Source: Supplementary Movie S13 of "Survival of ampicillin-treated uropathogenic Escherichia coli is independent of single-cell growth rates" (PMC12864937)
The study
The authors film single cells of the clinical isolate CFT073 in a microfluidic device before, during and after ampicillin, and ask which cell properties go with survival or death.

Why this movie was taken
It follows RpoS, a stress-response sigma factor, in cells whose native rpoS gene is replaced by an rpoS-mCherry fusion. The medium is M9 with glucose plus a 40-fold excess of αMG, a non-metabolizable glucose analog used to slow growth. Ampicillin (50 µg/ml) is given for 5 h, then washed out; the exact start time in this movie is not in the text available. Phase contrast is merged with fluorescence; red is taken to be RpoS-mCherry. Single panel: the large circle is the SU-8 microchamber, the small inner circle a supporting SU-8 pillar. The meaning of the white arrows is not stated in the text available. Images every 5 min; clock (h:min) 00:00 to 20:00. Scale bar 5 µm.

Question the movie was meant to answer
What happens to individual cells and their RpoS-mCherry signal before, during and after ampicillin, and is the signal related to each cell's fate?

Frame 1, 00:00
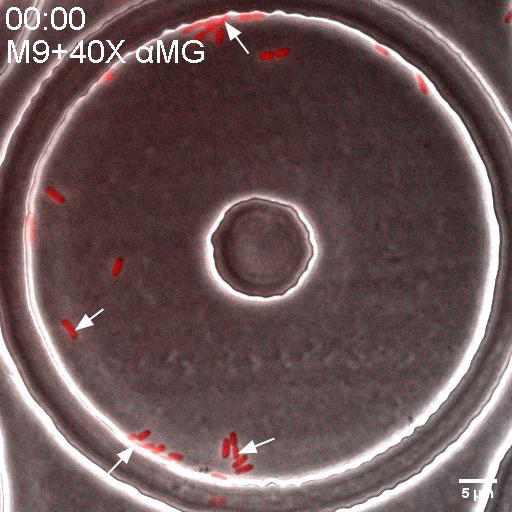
Uropathogenic E. coli CFT073 cells are growing slowly here, before ampicillin, and all those I can make out already contain RpoS. RpoS is the sigma factor that directs RNA polymerase to general stress-response genes. In fast-growing E. coli it is kept scarce, largely because RssB delivers it to the ClpXP protease; slow growth and carbon limitation let it accumulate. αMG probably produces that state by competing with glucose for uptake and phosphorylation by the PTS, yielding a sugar phosphate the cell cannot use. Because the fusion replaces native rpoS, mCherry reports each cell's RpoS level, although the tag could alter its turnover.

Ampicillin will block the penicillin-binding proteins that crosslink peptidoglycan. Other work shows that killing rises with growth rate, so slow growth, RpoS-dependent protection, or both could favour survival.

The medium label shows M9 with αMG and no drug. Roughly twenty cells sit singly or in small clusters, mostly along the chamber wall. They are short, intact rods about 2–3 µm long, as expected for poor growth, and an end-to-end pair suggests recent or ongoing division. Signal differs modestly between cells, but the bright phase halo makes wall-hugging cells unreliable to compare. One frame cannot give growth rates or link RpoS to fate.

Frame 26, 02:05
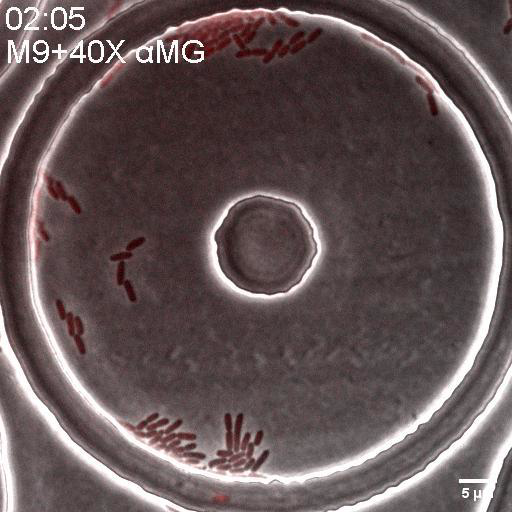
The cells are growing and dividing steadily in αMG, and as they do their RpoS-mCherry signal falls. The lone cell between pillar and wall becomes two by about 00:40 and four by about 01:40, so one generation takes roughly an hour; the arrowed cell near the wall also yields four, and the wall clusters expand into packed rows of intact rods.

The signal falls faster than growth can dilute it. In the lone cell it halves within about 40 minutes, while the cell is only about 40% bigger, and by 02:05 it is nearly sixfold lower although the lineage has grown about three and a half times. Even a complete stop in synthesis would not do that to a stable protein, so active loss is likely: RssB delivers RpoS to ClpXP in growing E. coli (PMC10957080). Photobleaching could contribute early, since background haze falls too. The starting RpoS was therefore probably carried over from a starved or stationary preculture, so my earlier suggestion that αMG was producing the high level now looks doubtful: αMG is still present and is not sustaining it.

The decline slows after about 01:30. CFT073 has an anti-adaptor, IraL, that can shield RpoS from RssB during growth (PMC10948607), which might help keep a small pool. Sister cells dim together, with no clear RpoS-high outlier away from the wall halo. No drug is present yet, so fate remains untested.

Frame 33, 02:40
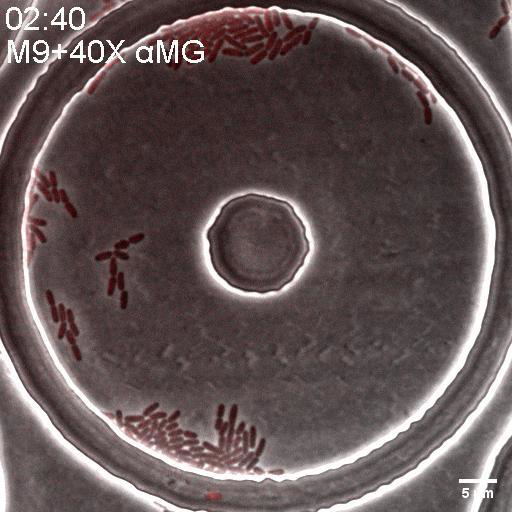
The cells are still in balanced growth in αMG without drug, and this interval adds about one more round of division. The microcolony between pillar and wall goes from four cells to about eight, with its divisions spread over the last 15 minutes or so. The colony that was arrowed earlier also reaches seven or eight, and two neighbouring wall clusters have grown into one packed group. Daughters remain short, intact rods, so elongation and septation are keeping pace. A generation of roughly an hour means αMG slows these cells but leaves them actively building peptidoglycan, the process ampicillin corrupts.

RpoS-mCherry, which fell earlier, now changes little by eye. A near-doubling without synthesis should have roughly halved it, so new RpoS may now be balancing dilution and proteolysis at a low steady level. Autofluorescence or display scaling could also set this apparent floor. Sisters still look alike, with no clear RpoS-high cell away from the wall halo.

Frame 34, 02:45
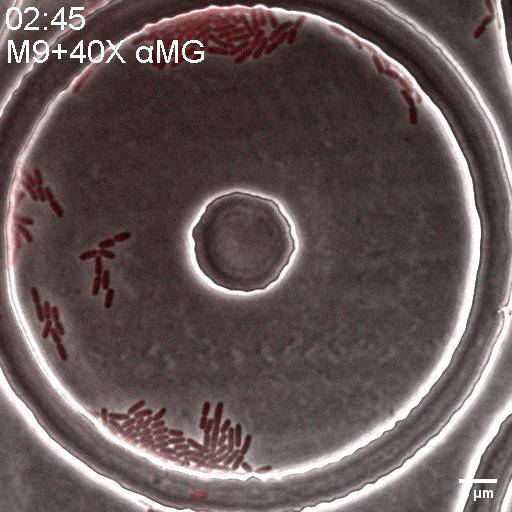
The cells did not visibly change over these five minutes. Their apparent displacement is a shift of the whole field, since pillar, chamber wall and every colony move together. Within the chamber each cell keeps its neighbours: the microcolony between pillar and wall still has about eight rods in the same branched arrangement, and the wall colonies keep their packing, so the cells are neither swimming nor being washed away.

With a generation of roughly an hour, five minutes should add only about 6% to cell length, too little to see by eye, so this is consistent with continued growth rather than evidence of a pause. RpoS-mCherry also stays at its low level with no new bright cell, which fits the suggested steady state but is too brief to test it. The label still shows αMG without ampicillin, and all the cells I can resolve remain intact, so this still serves as the pre-drug baseline.

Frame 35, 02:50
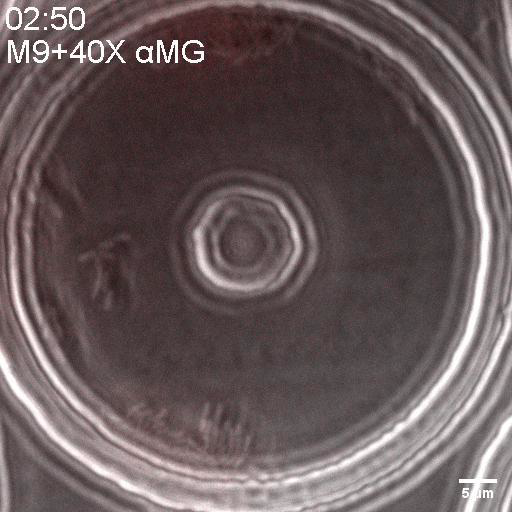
The cells show no biological change that can be read over these five minutes. Their sudden pale, ghost-like look is loss of focus rather than lysis, because the inert pillar and chamber wall blur into rings at the same moment. The microcolony between pillar and wall keeps its branched outline, and the parallel rods of the lower wall colony are still recognisable in place, so these groups have not dispersed or been washed out.

The apparent loss of RpoS-mCherry cannot be taken as degradation: defocus spreads each cell's fluorescence into the diffuse glow that remains over the dense upper colony. Even with RssB–ClpXP proteolysis, which in growing E. coli can clear RpoS within minutes, this frame could not show it.

The label still gives αMG without ampicillin, so drug-induced wall failure is not expected yet. Viability, division and RpoS level must be judged once focus returns, and 02:45 remains the last usable baseline.

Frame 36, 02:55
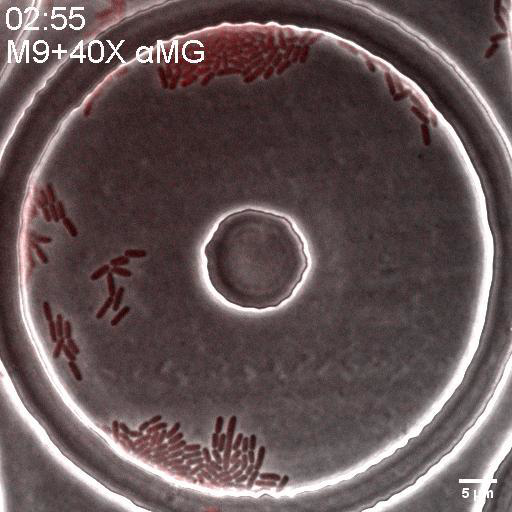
The cells came through the blurred interval unharmed, which confirms that their ghost-like look at 02:50 was loss of focus and not lysis. With focus back, the microcolony between pillar and wall still has about eight short, phase-dark rods in its branched arrangement, and the wall colonies keep their packing. Dense cytoplasm and intact outlines argue that the envelopes are sound, and I see no clear new division, as expected over a few minutes at a generation time of about an hour.

RpoS-mCherry is again detectable in all resolvable cells at a low level, so the apparent loss was not proteolysis. The signal looks stronger over the dense upper colony than in the isolated groups. Light from crowded neighbours, uneven illumination or the wall halo could produce that, so it is not yet evidence of an RpoS-high subpopulation. The label still shows αMG without ampicillin, so this frame restores the pre-drug baseline.

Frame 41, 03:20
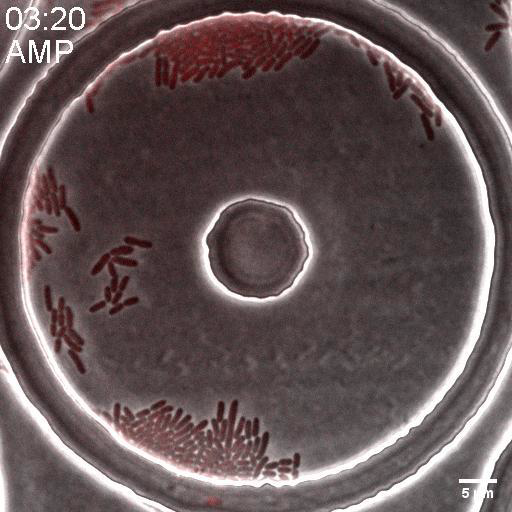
Ampicillin has just reached the experiment, but the cells still look like the growing population of a few minutes earlier. In the microcolony between pillar and wall, the lower rods elongate, pinch at midcell and separate by about 03:10–03:15, taking the group from about eight cells to ten or more, while the upper rods lengthen with few clear splits. That asynchrony means the drug meets cells at different stages of elongation and septation. The label changes to AMP at 03:15, so most of this division preceded exposure or was already under way.

Ten minutes or less after the switch, I see no bulges, ghosts or lysis. Ampicillin is probably starting to acylate penicillin-binding proteins, but wall failure normally needs continued growth with faulty crosslinking, and drug delivery into the chamber may lag the label.

RpoS-mCherry stays low and similar among sisters, with no visible induction yet. The dense upper colony still looks brighter, but crowding and the halo confound that difference. These cells set the signal to compare with later fate.

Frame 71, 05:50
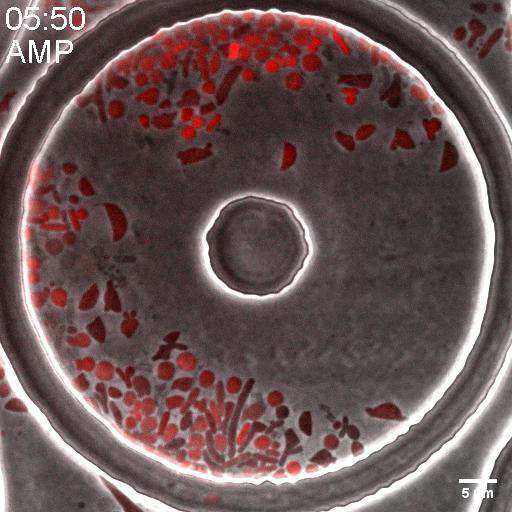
Ampicillin is now destroying the cells' ability to hold a rod shape. The first losses are early: a rod in the middle of the pillar-side microcolony has given way to small debris by 03:30, fifteen minutes after the label change. The other cells keep elongating, but bulging begins almost at once, with a rounded cell at the edge of the lower colony by 03:45 and a bulge in the pillar-side group by 03:50. Rounding sweeps the left and upper colonies by about 04:35 and reaches the packed lower colony mainly after 05:00. Growth with blocked crosslinking probably lets turgor push membrane through the weakened wall. Crescents may be bulges held on one side by remaining sacculus. Many cells stay phase-dark as spheres or crescents, so wall failure has not meant immediate lysis; a few filaments persist.

RpoS-mCherry rises and diverges between cells: many spheres brighten, while most crescents and filaments stay dimmer. Envelope stress and slowed growth could stabilise RpoS, as β-lactams induce it in other E. coli work, though thicker spheres also gather more light. A very bright cell in the pillar-side group, intact from 05:00 to 05:40, is gone by 05:50, leaving a faint trace, probably lysis. High RpoS therefore does not guarantee survival.

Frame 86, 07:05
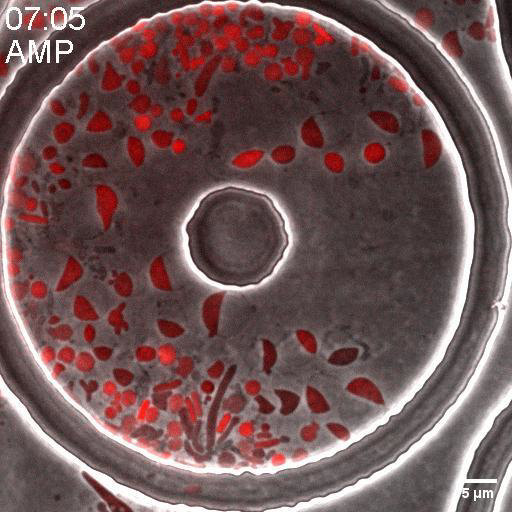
The cells that lost rod shape are mostly still holding together nearly four hours into ampicillin, and many keep remodelling. Beyond whole-field drift, irregular bodies become smoother crescents, wedges and lens shapes that enlarge and spread from the colony edges toward the pillar. I see no clear division into viable rods, so the spreading probably reflects envelope expansion rather than multiplication.

Faint arcs beside some crescents, and the wide gaps between them, suggest a pale swollen periplasm inside a rounded outer membrane, with dense cytoplasm pushed aside. That now seems likelier than my earlier idea of bulges held by sacculus, but phase contrast alone cannot prove it.

RpoS-mCherry rises in many crescents, narrowing their gap with the spheres, which weakens the link between shape and RpoS. Continued synthesis, reduced proteolysis or less growth dilution could explain it; cell thickness may contribute. Long filaments persist in the lower colony and stay comparatively dim. Retained cytoplasm is not proof of viability; recovery after washout must decide that.

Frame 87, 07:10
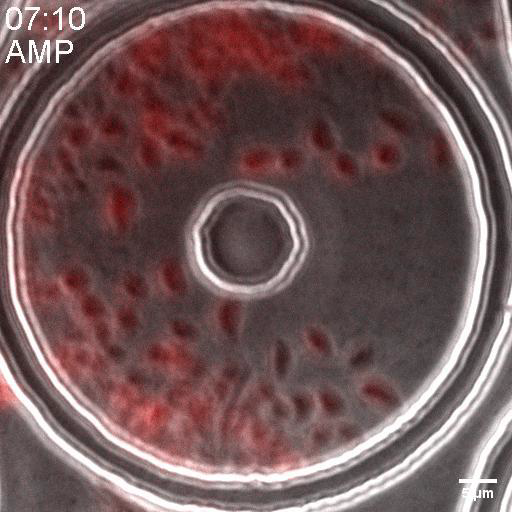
The wall-damaged cells show no readable biological change over these five minutes, still under ampicillin. Their shrunken, fuzzy look is loss of focus rather than a new wave of lysis, because the inert pillar and chamber wall blur into double rings at the same moment and the whole field shifts together. The isolated crescents, lens-shaped cells and spheres above the pillar and in the lower colony keep their neighbours and still appear as dark bodies, so most have evidently retained dense cytoplasm. Individual losses inside the crowded colonies would be missed.

The drop in RpoS-mCherry cannot be read as proteolysis or leakage, since defocus spreads each cell's light into a surrounding glow. Rank order partly survives: the dim lens-shaped cell in the lower group remains dimmer than its neighbours, which fits a real cell-to-cell difference lasting at least these minutes. The proposed swollen periplasm cannot be checked here, and 07:05 remains the last usable reference.

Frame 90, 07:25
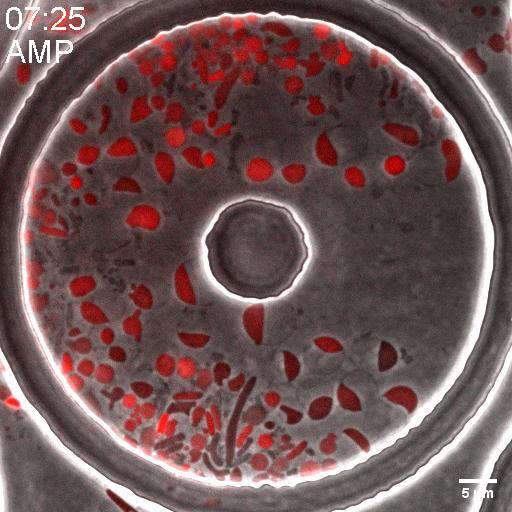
The wall-damaged cells are still mechanically active under ampicillin, with dense cytoplasm changing shape within minutes. With focus restored, the crescents and spheres are again sharp, confirming that 07:10 showed no wave of lysis. Near the lower wall, one lens-shaped cell becomes a teardrop and then a comma with a scooped edge. The dim cell beside debris goes from oval to half-moon, while a notched neighbour rounds up.

Faint round outlines adjoin several flat or concave faces, and RpoS-mCherry stays in the dark body, not the pale space. This strengthens the swollen-periplasm idea: the inner membrane probably still retains protein while the cytoplasm shifts, deforms or rotates inside a loose outer envelope. The crescent is therefore not a fixed endpoint, as my 07:05 description of smoothing implied.

RpoS-mCherry shows no clear net rise or fall since 07:15. The dim cell and long lower filament remain dim, so differences persist, but their meaning for survival is untested before washout.

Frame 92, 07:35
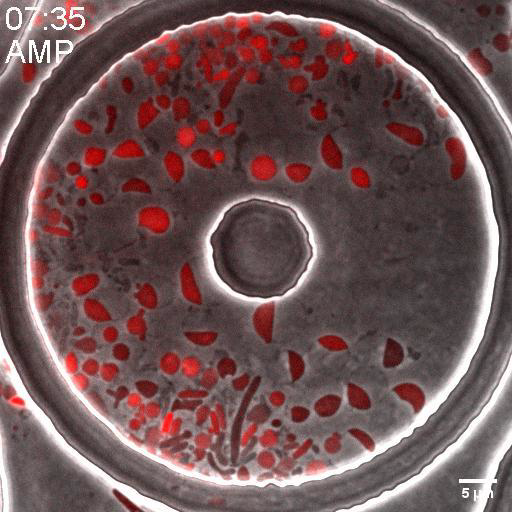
One wall-damaged cell has now lysed: the isolated bright sphere between the pillar and the upper wall is intact at 07:30, but by 07:35 only a faint round ghost remains. It loses dense cytoplasm and RpoS-mCherry together while its neighbours stay sharp and dark, so this is not defocus, washout or proteolysis of RpoS alone. The inner membrane probably ruptured, releasing soluble protein, while a remnant envelope kept the outline. I see no obvious swelling or dimming beforehand, so failure was abrupt, within one five-minute interval, though the cell had survived hours of ampicillin.

This sphere was among the brighter isolated cells, while dimmer crescents and the dim half-moon near debris persist. As with the earlier loss, high RpoS did not protect it, but one cell cannot show that RpoS predicts death. Other bodies keep remodelling: the teardrop in the lower group becomes rounder, and the notched cell left of the pillar smooths out. Ampicillin is still present, so recovery remains untested.

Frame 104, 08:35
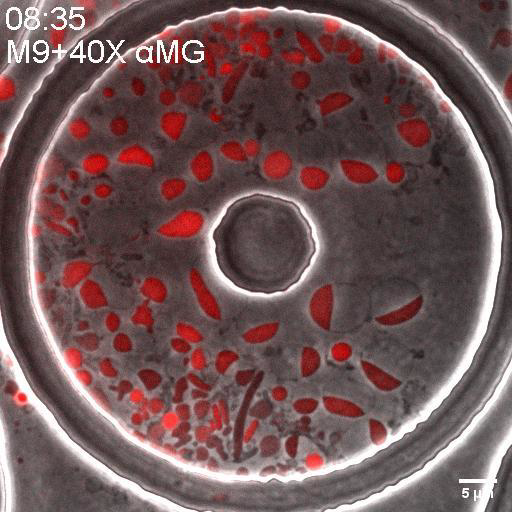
The wall-damaged cells reach drug washout still deforming, and none clearly divides. The label returns to αMG medium at 08:20, five hours after ampicillin began. The crescent below the pillar and the formerly dim half-moon beside debris now each sit against one side of a large, thin-walled pale sphere, roughly 7 µm across. This strongly supports a swollen periplasm: RpoS-mCherry stays in the dense cytoplasm, so the inner membrane probably still holds while the outer membrane balloons.

Losses continue before washout, among bright and dimmer cells alike. A bright sphere in the pillar's upper-left group vanishes by 07:55; so does the comma-shaped crescent near the lower wall, leaving only debris. The bean-shaped cell at the right wall becomes a pale, rounded body by 08:05 and disappears by 08:15, probably by lysis. Around 08:05 a lens-shaped cell becomes a bright sphere with adjacent debris, perhaps because its outer envelope ruptured; rounding could itself brighten RpoS-mCherry by thickening the cell. The large sphere above the pillar swells and dims, suggesting dilution. Bright and dim cells both persist, so RpoS still does not separate fates.

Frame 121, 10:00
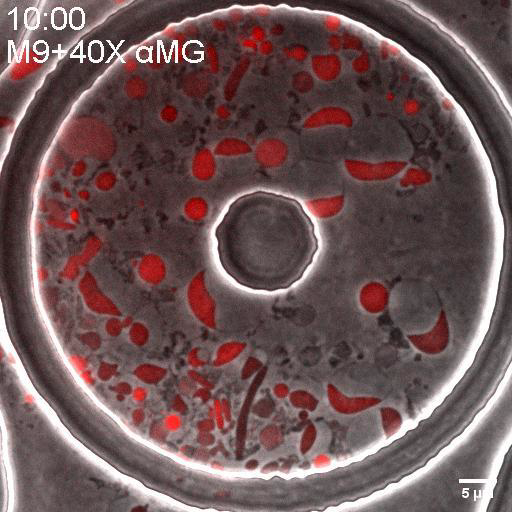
Removing ampicillin has not rescued most cells: more than an hour after washout they still enlarge, rupture and lyse. PBPs already acylated by the drug, or a sacculus too damaged to serve as a template, probably keep the wall from being restored.

The half-moon cell below the pillar wraps around its pale sphere until 09:45. By 09:50 the pale sphere is gone and the dense body is round, with debris beside it, as expected if the outer envelope burst and freed the inner cell. This strengthens my 08:05 interpretation. Left of the pillar, a bright crescent rounds up by 09:20 and is lost by 09:25, so rounding can precede lysis. Its spherical neighbour roughly doubles in diameter and pales within five minutes, by 09:55, yet its total RpoS-mCherry is nearly unchanged. Water entry and dilution therefore explain the paling, and its membrane still retains protein.

One cell behaves differently. In the lower-left colony an oval body with no rod shape becomes heart-shaped and, by 10:00, has nearly pinched off a small dense lobe. This may be irregular division, though one constriction cannot establish recovery.

RpoS-mCherry does not separate fates: the bright teardrop left of the pillar is lost by 08:45, dimmer crescents also disappear, and both kinds persist, including the dim filament.

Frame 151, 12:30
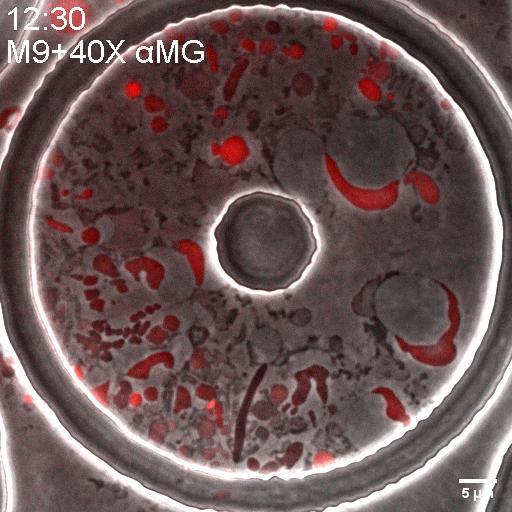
Four hours after washout, the wall-damaged cells are splitting into two courses: many still lyse, while some divide irregularly into small dense bodies. In the lower-left colony the heart-shaped body sheds its lobe just after 10:00, opens into branched pieces by about 11:10 and becomes a chain, then a cluster of small bodies. A large crescent above it becomes lobed from about 10:50 and later fragments, and a rounded neighbour also begins to split. Near the upper-right wall, an irregular body necks in two by 10:50. None has rod shape, so this resembles L-form-like budding with growth, although mere cytoplasmic breakup cannot yet be excluded. E. coli given penicillin in other work lost its wall, divided irregularly and returned to rods after the drug was removed, though in hypertonic medium (PMC7991099).

The giants fail in different ways. The round cell presumably freed by envelope rupture is swollen by 11:00 and a ghost by 11:30, so that escape was not rescue. Above the pillar, one crescent loses its pale sphere and rounds up by 12:10, whereas its neighbour later loses its RpoS-rich cytoplasm and leaves the pale envelope. Near the lower wall, RpoS-mCherry fills a pale sphere evenly at 11:55, as if the inner membrane burst into a still-closed outer one. Either membrane can therefore fail first. Remaining spheres reach about 10 µm.

The small bodies look relatively dim in RpoS-mCherry, perhaps from growth dilution or thinness. The filament also dims while barely elongating, so low RpoS alone does not mark recovery.

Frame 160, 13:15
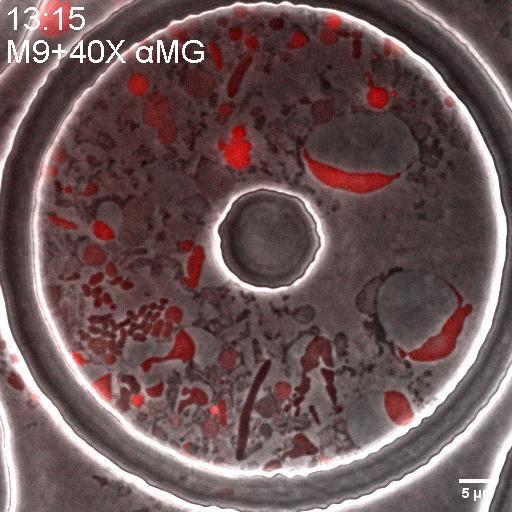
Some wall-damaged cells now appear to be recovering: the small dense bodies in the lower-left colony multiply from roughly twenty to nearly forty and are mostly short ovals or stubby rods. A lobed body beside them splits into several pieces, so breakup contributes, but the cluster also gains total dense area, implying growth. My 12:30 alternative of mere cytoplasmic breakup therefore looks less likely. Probably, newly made, uninhibited PBPs are rebuilding wall and allowing septation. A smaller group above also becomes compact ovals, and a branched cell below the pillar beads into chains.

Other cells still fail. The C-shaped cell left of the pillar disappears with its pale sphere between 12:50 and 13:00, and a pair in the upper-left colony swells and pales by 13:10. The bright cell above the pillar becomes many-lobed without clear separation.

The multiplying bodies are fairly uniform and dimmer in RpoS-mCherry than many spheres, consistent with growth dilution or thinness. The equally dim filament still does not divide, so low RpoS may follow regrowth rather than cause it.

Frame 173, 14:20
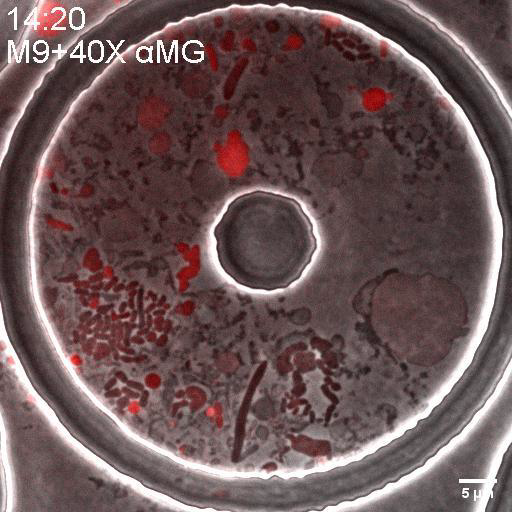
Recovery and death now run side by side. In the lower-left colony, the dense bodies grow from about forty to roughly a hundred, slightly more than one doubling in about an hour, with many now rod-like. Separate groups of stubby cells multiply near the lower-left wall and the upper-right wall, and the cell below the pillar breaks into chains. Renewed growth with septation now looks secure, probably with wall synthesis restored.

The giant cells fail by two routes. Above and right of the pillar, the pale sphere collapses by 13:50, freeing a round dense body that lyses by 14:10. Below it, the crescent contracts to a teardrop, then RpoS-mCherry suddenly fills the whole pale sphere, evenly and faintly, by 14:10. It fades by 14:20 while the outline remains nearly round. A smaller neighbour at the lower wall does the same at 13:20, and its total RpoS-mCherry stays almost unchanged for ten minutes before vanishing by 13:35. The protein has thus moved into the pale compartment without leaving the cell: the inner membrane has probably burst into the swollen periplasm while the outer membrane briefly holds. In other work, wall-deficient E. coli became large spheres with a vast periplasmic space (PMC7991099), which makes this reading the best supported yet.

Dividing cells remain relatively dim, but so does the undivided filament, so low RpoS may accompany regrowth without being sufficient for it.

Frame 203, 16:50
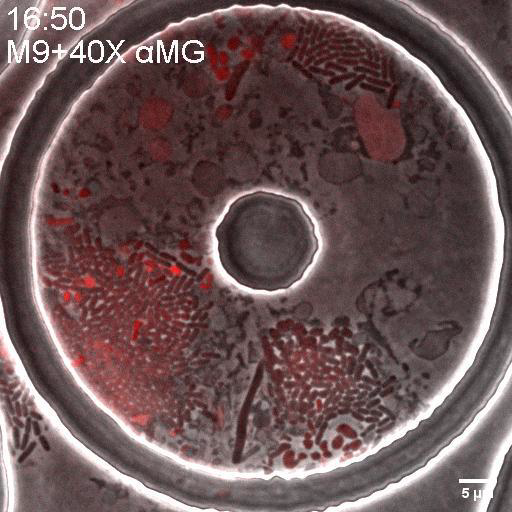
Recovery is now exponential rod growth, while most remaining giant cells fail. The upper-right wall colony grows from about ten stubby cells to roughly 70–80 aligned rods, or about 50 minutes per generation, close to the pre-drug pace. Elongation and septation have therefore resumed, and rod shape returns over generations as new wall probably replaces damaged wall. The lower-left groups merge into several hundred cells; below the pillar, rods surround an oval core. Near the lower wall, a lobed body breaks into rounded pieces from about 15:45, perhaps a later recovery.

The lobed cell left of the pillar releases a faint RpoS-mCherry cloud by 15:25, and the RpoS-rich lobed cell above the pillar, already swollen and pale by 15:10, is gone by 15:30. The upper-right sphere swells and pales but persists.

Dividing rods are mostly dim in RpoS-mCherry; the lower-left haze probably reflects crowding or stacking. One bright, wedge-shaped cell there stays undivided amid dividing neighbours, supporting a link between high RpoS and arrest, but the dim filament also remains undivided. RpoS tracks growth state better than survival.

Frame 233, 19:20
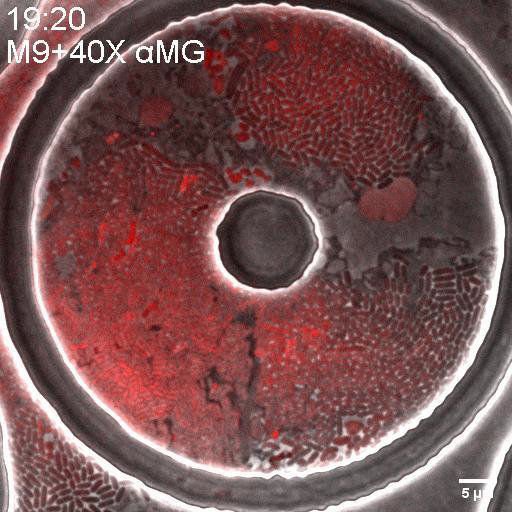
Recovered descendants now fill much of the chamber: the upper-right colony grows from roughly 70–80 rods to several hundred, about a doubling per hour. The lower-left mass meets the lower colony by about 18:05–18:30, after which both compress debris into dark seams.

The RpoS-dim filament, caught at that boundary, fades after 18:30 and is gone by 19:20, leaving only a ragged seam. It probably died or collapsed without dividing, so low RpoS did not ensure recovery. The swollen upper-right giant keeps its faint, even RpoS-mCherry as rods push it toward the pillar and dent it, suggesting a soft, still-closed envelope.

RpoS-mCherry rises across crowded interiors, while rods at the lower-right front stay dim and larger. Local nutrient depletion could slow interior cells and stabilise RpoS, but stacking and neighbours' light would mimic this. My 16:50 description of dividing rods as mostly dim thus applies to uncrowded growth. A bright body in the lower-left mass remains undivided, still linking high RpoS with arrest rather than with survival.

